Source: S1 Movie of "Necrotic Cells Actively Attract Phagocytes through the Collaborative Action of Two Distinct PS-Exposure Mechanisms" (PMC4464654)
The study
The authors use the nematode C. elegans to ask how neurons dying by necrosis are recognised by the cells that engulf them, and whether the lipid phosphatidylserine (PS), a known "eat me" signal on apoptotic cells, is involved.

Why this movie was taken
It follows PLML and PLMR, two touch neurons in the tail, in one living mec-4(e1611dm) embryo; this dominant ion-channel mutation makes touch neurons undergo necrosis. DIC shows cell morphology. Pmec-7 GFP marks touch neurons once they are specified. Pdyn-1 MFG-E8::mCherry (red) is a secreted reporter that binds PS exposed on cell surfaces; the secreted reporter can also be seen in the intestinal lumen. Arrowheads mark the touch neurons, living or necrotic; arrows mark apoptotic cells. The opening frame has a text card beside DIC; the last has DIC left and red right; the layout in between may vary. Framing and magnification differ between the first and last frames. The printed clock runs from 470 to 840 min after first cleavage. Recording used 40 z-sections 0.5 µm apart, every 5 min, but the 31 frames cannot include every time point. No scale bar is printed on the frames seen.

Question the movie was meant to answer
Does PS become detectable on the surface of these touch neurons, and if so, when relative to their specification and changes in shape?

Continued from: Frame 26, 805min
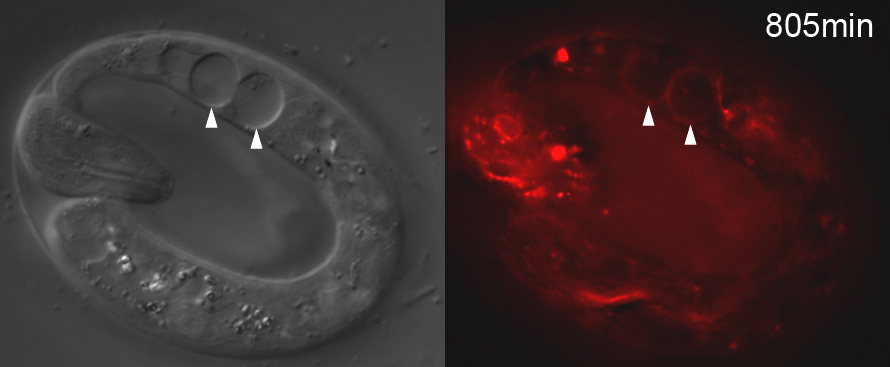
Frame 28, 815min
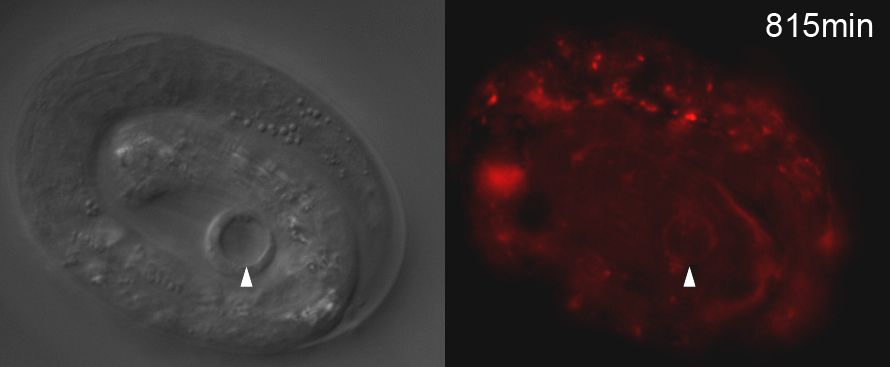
Necrotic touch neurons still expose PS and remain uncleared. At 810 min the marked cell in the inner limb is a round, sharply bounded body with a thin, faint but nearly complete MFG-E8 rim, next to brighter, irregular reporter that does not belong to its edge. At 815 min a marked sphere of the same width, equal to that of the neurons at 805 min, again carries a nearly complete ring around a dim interior. The two views agree that PS stays on the surface as the embryo turns, and that swelling has stopped advancing, as if ion and water entry had come close to balance.

The cells' names are unclear: at 810 min the two marked cells lay in different limbs, so they may not be PLML and PLMR, and one could be an ALM. The sphere's thick, uneven DIC border at 815 min could be a partner lying beneath it, an engulfing cell or a focus effect, so engulfment cannot be claimed. With no shrinkage visible, PS exposure persists without evident removal. The long curved MFG-E8 line nearby still fits gut lumen better than neuronal surface.

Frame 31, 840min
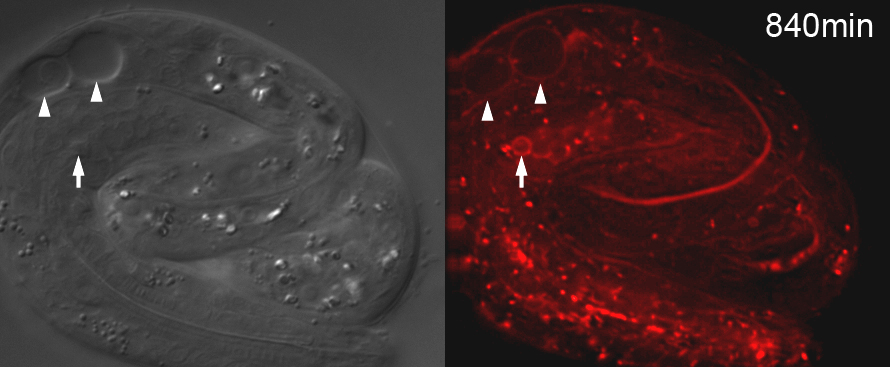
Both touch neurons of a touching pair, probably PLML and PLMR, persist as large necrotic bodies with PS exposed, nearly two and a half hours after rounding was first seen. The labelled gut lumen curves toward them, which fits a tail position. At 835 min the larger neuron carries one of the strongest rims so far, and at 840 min MFG-E8 draws a thin, nearly complete ring around it, matching its DIC edge; the smaller has a fainter, partial rim. The marked cell at 825 min shows a faint, uneven rim beside a bright patch, and the smaller neuron's rim was unclear at 835 min, probably because of viewing depth rather than PS loss.

An apoptotic corpse carries a much smaller, brighter ring, so both kinds of death expose PS. Other work finds that they share the transporter CED-7, while calcium-dependent exposure through ANOH-1 is used in necrotic neurons (PMC10113483).

Neither neuron has clearly shrunk or disappeared. In another recording of this mutant a PLM neuron reached its maximal size only at 870 min (PMC7904182), so the movie may simply end before clearance starts. PS could mark these cells for engulfment, but this movie shows exposure following specification and swelling; it does not show recognition or clearance.

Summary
PLML and PLMR acquire touch-neuron identity, live for hours with a harmful ion channel, then swell and soon expose PS. Pmec-7 GFP marks both by 500 min and persists at 600 min, while the somata become spindle-shaped. From 665 to 690 min they show neither swelling nor PS. PLMR is probably rounding at 695 min and both at 700 min, still without a rim, although MFG-E8 rings an apoptotic corpse at 695 min. One neuron is plainly vacuole-like at 715 min and carries a faint rim along most of its edge; the rim is nearly complete at 725 min, clearer at 760–765 min and present on both cells by 800–805 min. The larger neuron gains about two and a half times in volume between 715 and 785 min, then plateaus; its partner catches up by 800 min. An ALM neuron is also swollen and labelled at 740 min. A touching pair, probably PLML and PLMR, remains labelled at 840 min. Mutant MEC-4 is known to admit excess cations, so water entry probably drives the swelling. In other recordings, calcium peaks precede both swelling and PS, and exposure depends partly on ANOH-1 (PMC7904182); neither was imaged here, and no engulfment was seen.

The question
Yes: PS becomes detectable on these necrotic neurons, more than three hours after specification was seen and shortly after visible swelling. GFP identifies the pair at 500 min; neither is swollen or ringed at 690 min. Rounded bodies appear at 695–700 min without a rim, and a faint rim is present at 715 min, so the lag is roughly 5–25 min if the same cell is followed. That order agrees with other recordings of this mutant, where swelling is visible at about 695 min on average and PS follows it (PMC7904182). Signal then strengthens until 800–835 min, although single views weaken as the embryo rolls. The timing is limited by soft early contours, unnamed arrowheads, unshown time points and a first rim close to the detection limit. Earlier exposure below detection remains possible, and nothing here shows that engulfing cells recognise this PS.

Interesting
1. The paired neurons round up within minutes of each other but do not grow alike: one is about two thirds as wide as the other at 760 min and four fifths at 785 min, yet they are equal by 800 min, and the smaller gains its rim later. Channel dose or ion-handling capacity may vary between equivalent cells. Confidence is moderate, because section depth contributes. Tracking both volumes in 3D with tagged MEC-4 and a calcium sensor would test it.

2. Apoptotic corpses carry brighter rings than necrotic neurons, about three to four times stronger against their surroundings at 720–725 min. Swelling could dilute PS over more membrane, or the routes could contribute unequally: CED-7 acts in both deaths, ANOH-1 in necrotic neurons (PMC10113483). I am fairly sure of the brightness difference, not its cause. Integrated ring intensity from z-stacks, in mutants of each route, would separate these.

3. Labelled necrotic cells persist for about two hours after their first rim, so PS exposure does not ensure prompt clearance. Their size may slow engulfment, MFG-E8 binding may mask PS, or removal may normally start later, since another PLM neuron reached full size only at 870 min (PMC7904182). Confidence in persistence is moderate, since rolling complicates identity. Longer recording with an engulfing-cell membrane marker, with and without the reporter, would test it.

